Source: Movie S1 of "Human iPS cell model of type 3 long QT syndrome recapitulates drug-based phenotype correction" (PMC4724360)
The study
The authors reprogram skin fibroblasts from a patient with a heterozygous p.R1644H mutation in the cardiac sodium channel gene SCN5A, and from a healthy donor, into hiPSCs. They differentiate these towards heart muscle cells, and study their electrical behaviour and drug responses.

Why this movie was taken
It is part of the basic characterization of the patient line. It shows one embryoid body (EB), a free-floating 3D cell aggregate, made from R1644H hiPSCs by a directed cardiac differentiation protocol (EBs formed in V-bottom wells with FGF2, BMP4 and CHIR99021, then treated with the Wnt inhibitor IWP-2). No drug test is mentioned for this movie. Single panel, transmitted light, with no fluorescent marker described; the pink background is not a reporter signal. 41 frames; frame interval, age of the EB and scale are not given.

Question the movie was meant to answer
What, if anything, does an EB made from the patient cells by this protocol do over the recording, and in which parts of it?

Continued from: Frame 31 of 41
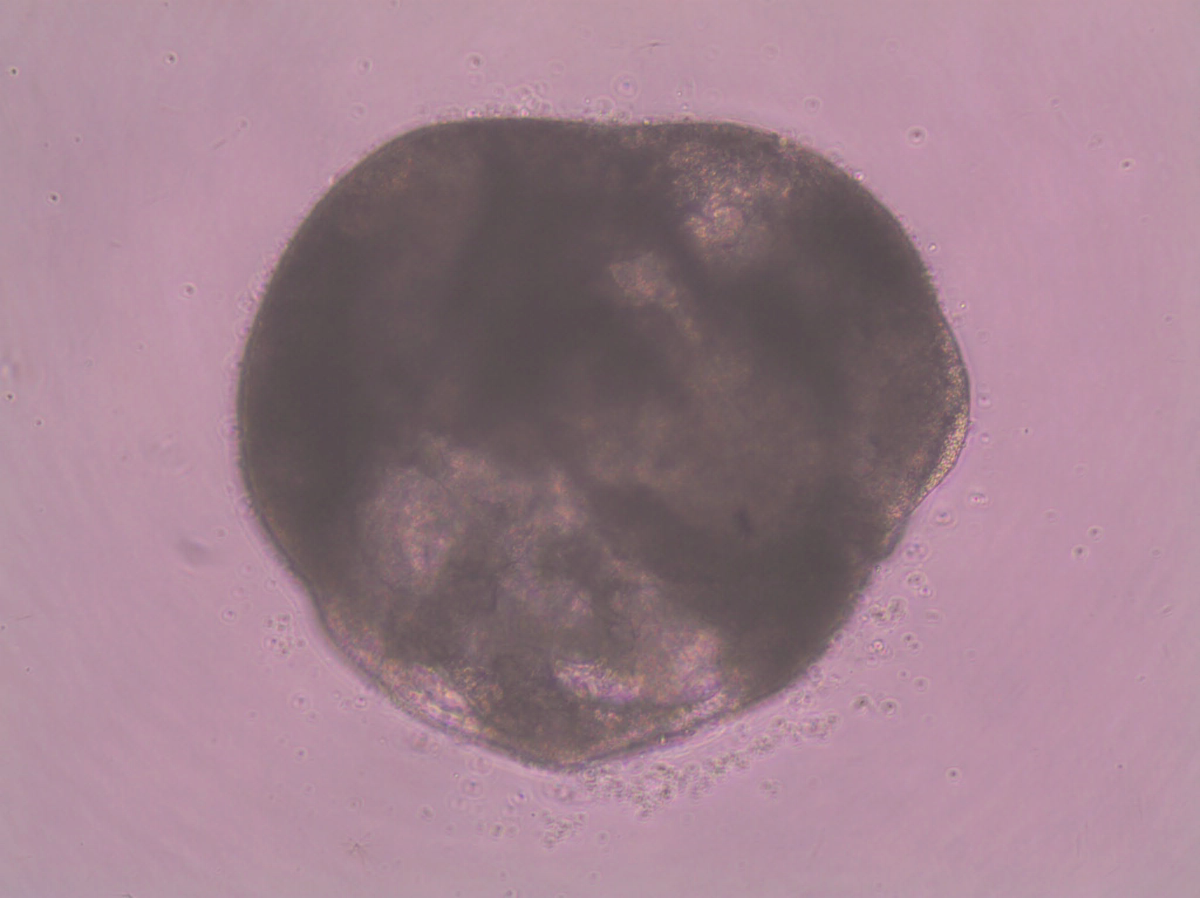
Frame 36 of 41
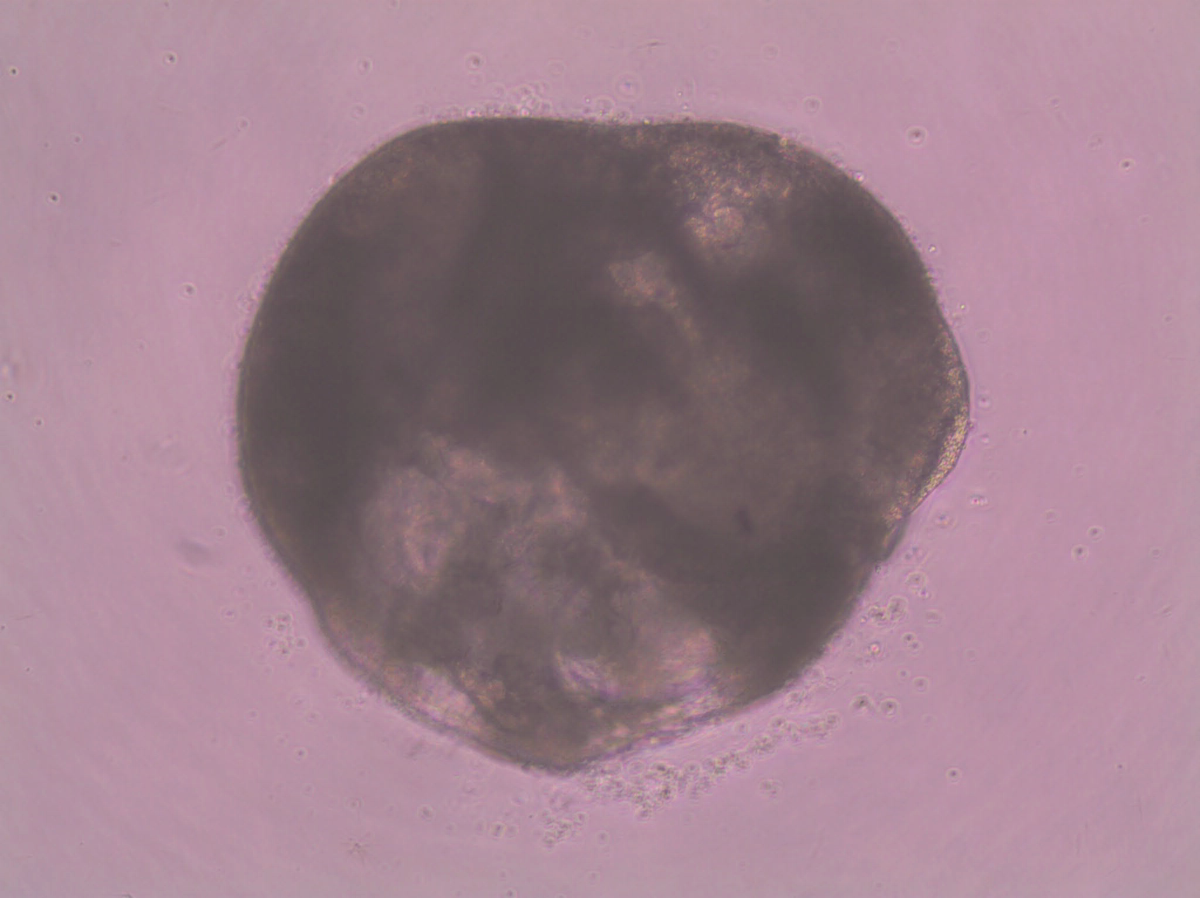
The embryoid body beats a fourth time, within the predicted window, and the opposite flank leads once more. In frame 35 the light pocket on that flank and the upper light patch shift while the lower lobe is still at rest. By frame 36 the lobe is contracting: the larger pocket has shortened, the clear gap near the lower flank has reopened and the tip is pushed out. The notched flank has moved outward only part of the way and the lobe is blurred, as in frame 8, so this frame probably catches it in mid-shortening.

The lobe contractions are ten, nine and nine frames apart, which a single constant period, sampled at this frame spacing, could produce. The more or less advanced shape caught in each contraction frame fits the same period. That supports a steady pacemaker-like source, with no skipped or early beat so far, although small variation could hide between frames.

All four beats ran from the opposite side to the lobe, so excitation probably takes the same route each time. The lobe still makes by far the largest movement. Such regularity does not exclude a prolonged action potential.

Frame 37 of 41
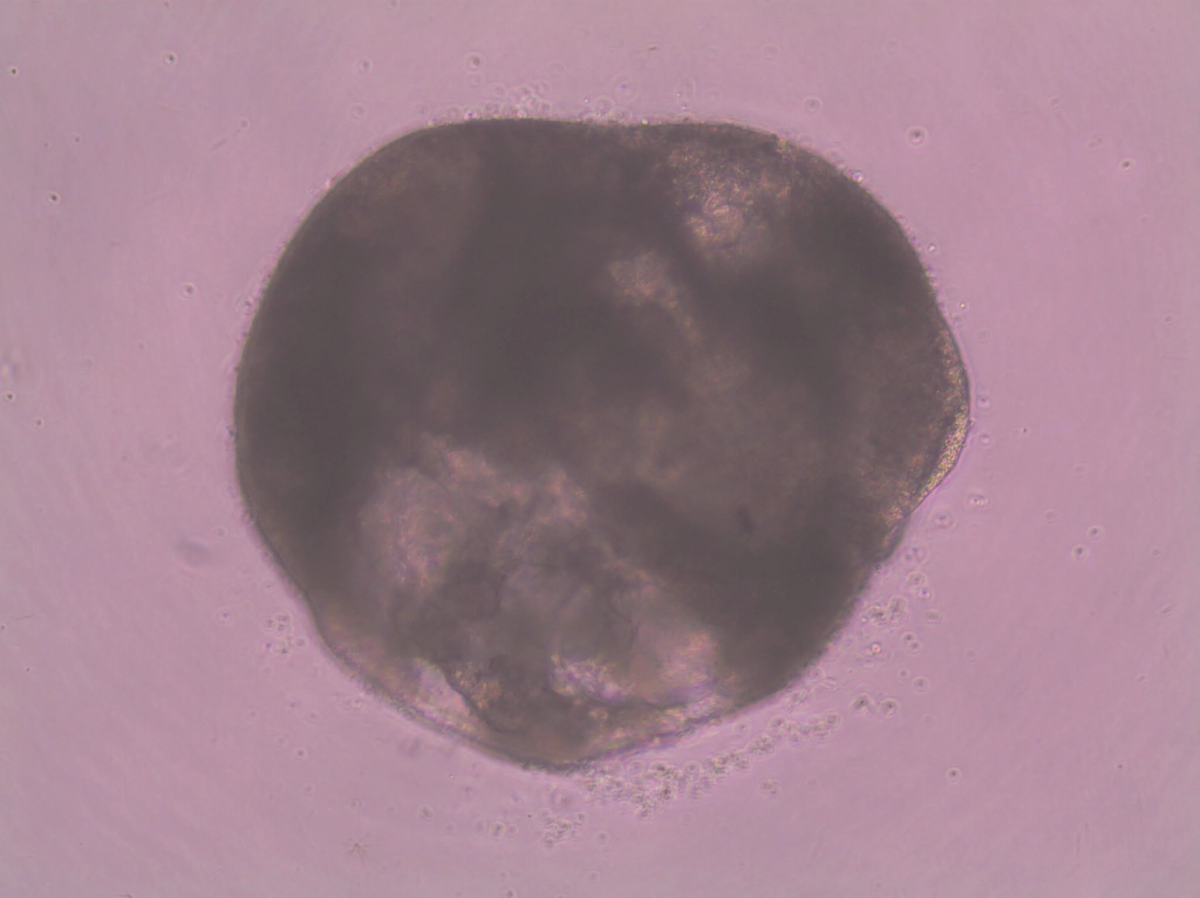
The lower lobe is still contracted in its fourth beat, and the notched flank only now reaches its full bulge. The larger pocket near the lower edge broadens and regains a clear lower margin, but remains displaced toward that flank. The gap near the lower flank stays open with a sharper inner border that runs farther toward the tip, and the tip has hardly retreated.

The frame looks like frame 9: part of the lobe has begun to rearrange while the whole still carries tension. Some cardiomyocytes probably keep cross-bridges attached while other parts are already released, through small activation delays or unequal stiffness. The flank bulging after the lobe began to shorten fits tissue displaced by that shortening. Peak deformation may fall between this frame and the last, which was blurred.

The opposite flank, which moved first, is already close to rest. The upper outline moves very little and the loose cells stay put. Tension lasting into a second frame is not evidence of a prolonged action potential.

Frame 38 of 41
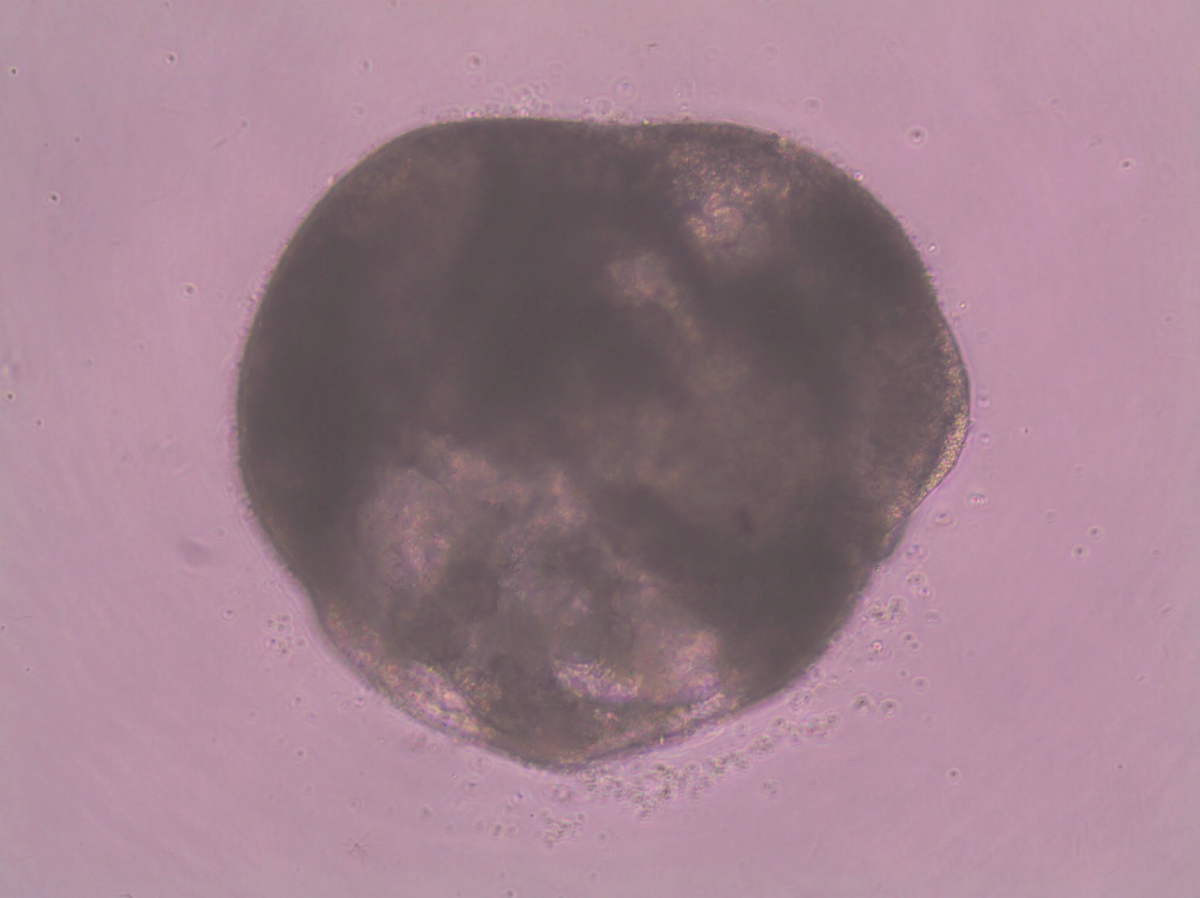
The lower lobe now releases the tension it still held in frame 37, so its fourth beat ends on the same schedule as the first three. The gap near the lower flank has lost its sharp inner border and filled with granular tissue, the flank edge has drawn inward so the notch is back, and the light tissue deeper in the lobe is rounder and better defined. The tip and loose cells barely move.

The inward shift extends up the flank above the notch, undoing the bulge of frame 37, which fits tissue passively displaced by the shortening lobe and now returning. Probably calcium is falling and the last tension-bearing cross-bridges are detaching in the coupled cardiomyocytes.

Gap and flank have released two frames after the contracted shape appeared in all four beats, so contraction length shows no beat-to-beat change at this sampling. Differences shorter than a frame, and action-potential duration itself, stay hidden.

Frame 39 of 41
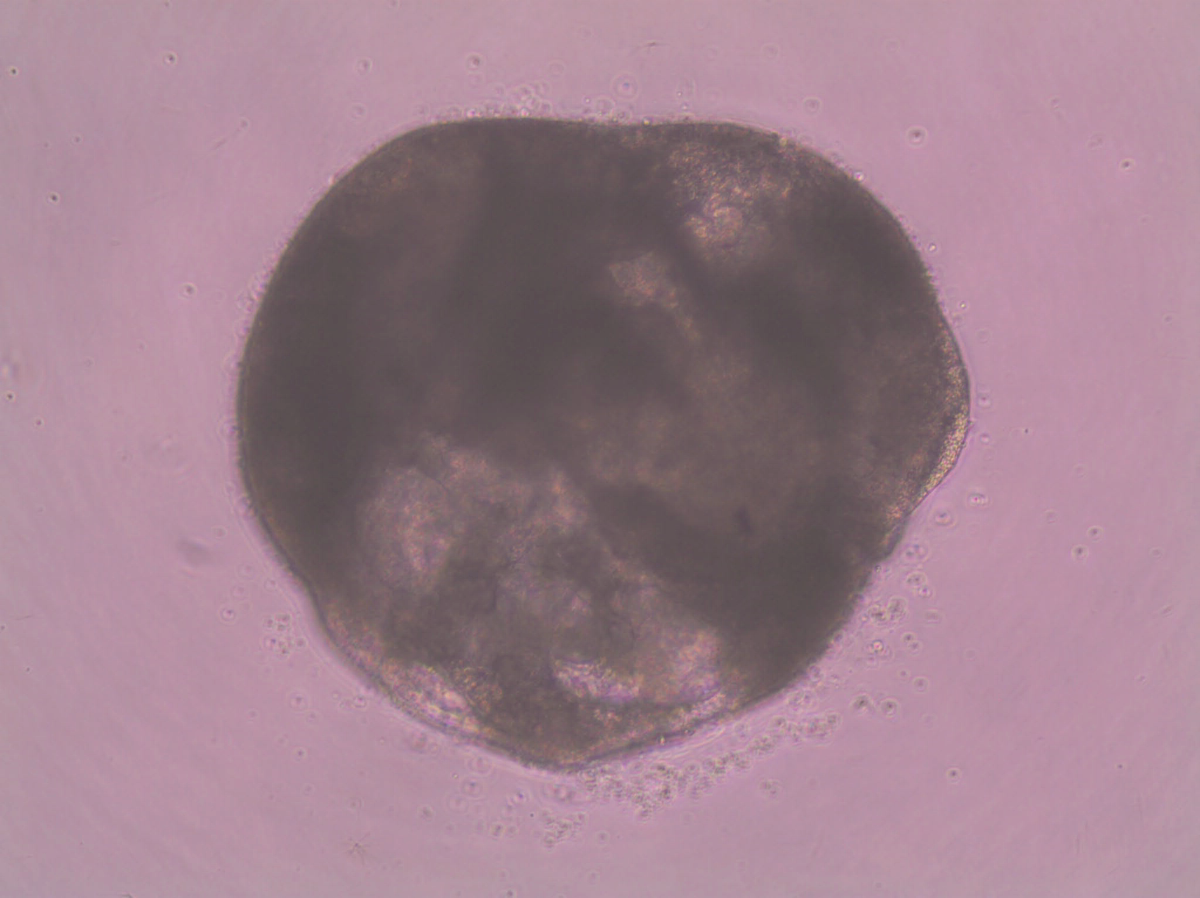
The lower lobe has essentially reached mechanical rest after its fourth beat. The larger pocket near the lower edge, the granular tissue filling the former gap, the blunt tip and the flank notch keep their frame 38 shapes, so most cross-bridges have probably detached and cytosolic calcium is probably low again.

The flank above the notch may still draw inward very slightly. The shift is barely above frame-to-frame variation, but a similar one was suspected at the end of the first and third beats. Its recurrence makes slow viscoelastic settling of passively displaced tissue a little more plausible, although a weak, late release of tension in that flank would look the same.

The upper patches, outer surface and loose cells stay put, and no early extra twitch has followed. At the present rhythm the next beat would fall around frame 45, after the recording ends, so continued rest would be expected and would not mean that the pacemaker-like activity had stopped.

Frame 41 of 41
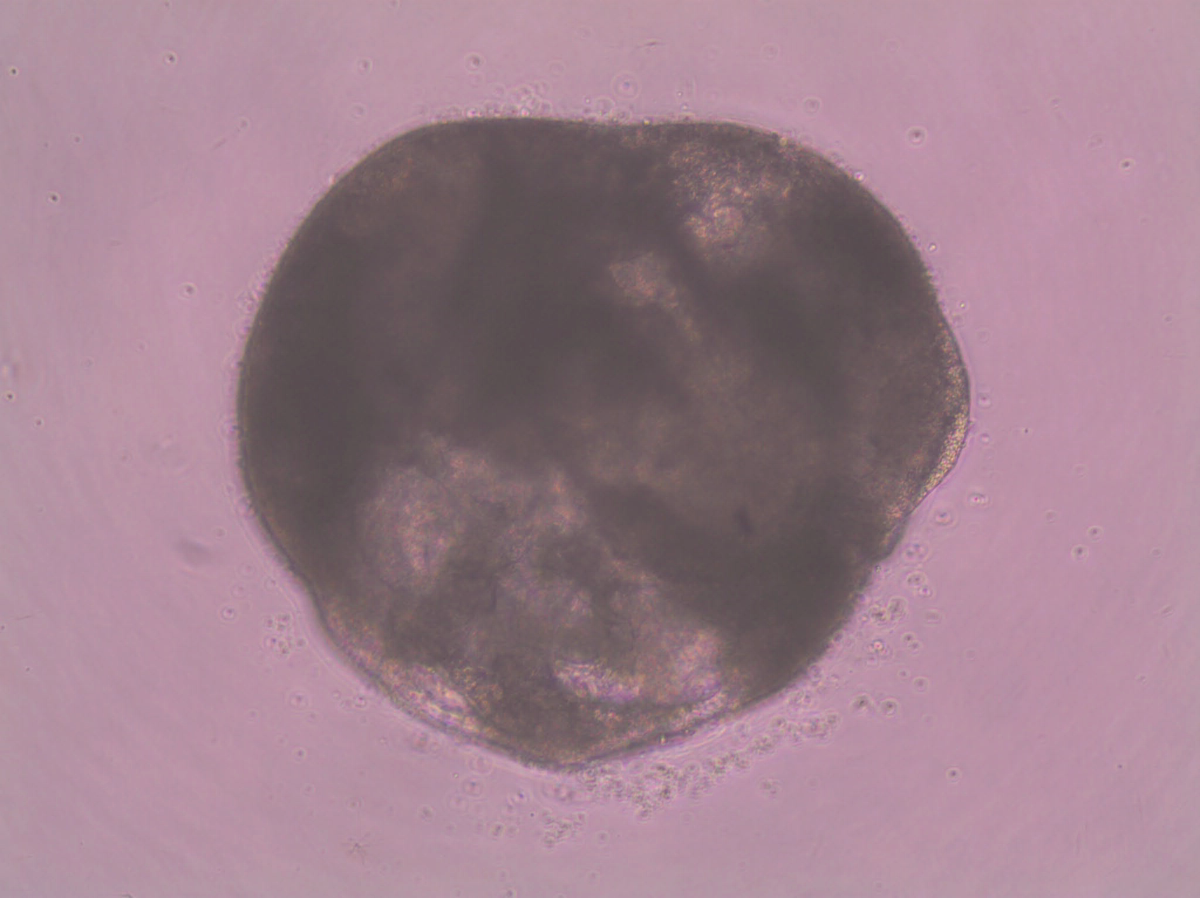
The embryoid body stays at mechanical rest through the end of the recording: the lower pockets, the granular tissue, the blunt tip, the flank notch and the opposite flank keep their shapes. The cardiomyocytes are probably in a diastole-like interval, with low cytosolic calcium. No extra twitch follows the fourth beat, and since the next was due only after the recording ends, this rest does not mean that pacemaking has stopped.

Overall, the patient cells formed tissue that contracts spontaneously and almost regularly, with four lobe contractions nine to ten frames apart. Each beat shows first as a small movement of the opposite flank and the upper light patch, then about one frame later as the large deformation of the lower lobe, which lets go two frames after that. Contraction is therefore not confined to the lobe, and excitation probably spreads from the opposite side; the dense body between may conduct, contract weakly or hide activity by its opacity. Beating muscle can form in these R1644H cells, but this says little about the channel: in other work, hiPSC cardiomyocytes lacking Nav1.5 still beat spontaneously (PMC8387439). Without electrical recording, the effect on repolarization stays untested.

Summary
This patient-derived embryoid body contains tissue that contracts spontaneously and rhythmically, as coupled cardiomyocytes do. Each of the four beats runs in the same order. First the thin light pocket on the flank opposite the notch, together with the upper light patch, shifts slightly (frames 7, 17, 26 and 35, with a trace already in 16). About one frame later the lower lobe deforms several times more strongly (frames 8, 18, 27 and 36): its larger pocket shortens, a gap opens near the lower flank, the notched flank bulges and the tip is pushed out. In the next frame the pocket regains its length while the gap stays open, and by frames 10, 20, 29 and 38 gap and flank have let go. Slow settling follows, with nearly the same resting shape each time.

In cardiomyocytes generally, an action potential admits calcium, cross-bridges shorten the cell, and calcium removal relaxes it. Probably a pacemaker-like source on or near the opposite side excites the tissue and the impulse spreads to the lobe. Lobe contractions ten, nine and nine frames apart fit one constant period of about 9.3 frames. Calcium, voltage and real time were not measured.

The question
The embryoid body beats four times, nearly regularly, with mechanical rest between beats. The largest movement is in the lower lobe and the notched flank beside it, but the opposite flank and upper light patch move first in every beat, so they are not simply pulled by the lobe. The dense body is carried along only slightly; opacity or stiffness could hide weak activity there. Nearly all loose cells outside stay put, excluding drift. The result supports cardiac differentiation of the R1644H line, but no marker confirms cell identity. Beating is not specific to the patient line, since a healthy-donor cluster made by directed differentiation beats in another movie of this study, and hiPSC cardiomyocytes lacking Nav1.5 also beat (PMC8387439). Neither action-potential duration nor any effect of the mutation can be judged.

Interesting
First, the opposite flank leads the lobe by about one frame in all four beats. I am confident of the order, less of the cause: spread of excitation from a source on that side is most likely, but a hidden group in the dense body could drive both, and tissues may take different times to shorten visibly. Fast calcium or voltage imaging would map where activation starts and how it travels.

Second, movement shows best where the tissue is lighter and pocketed. Cardiomyocytes may be concentrated there, or these compliant regions may simply reveal force generated elsewhere. Staining sections for cardiac troponin T and connexin 43, or calcium imaging throughout the depth, would test it.

Third, the pocket regains its length while the gap is still open in every beat, but how far the flank has recovered by then varies. Sampling one repeated movement at slightly different moments explains the variation, so the lag within the lobe may be shorter than a frame. The nature of the pacemaker-like source is a guess; blocking pacemaker current with ivabradine or sarcoplasmic calcium release with ryanodine would help identify it.

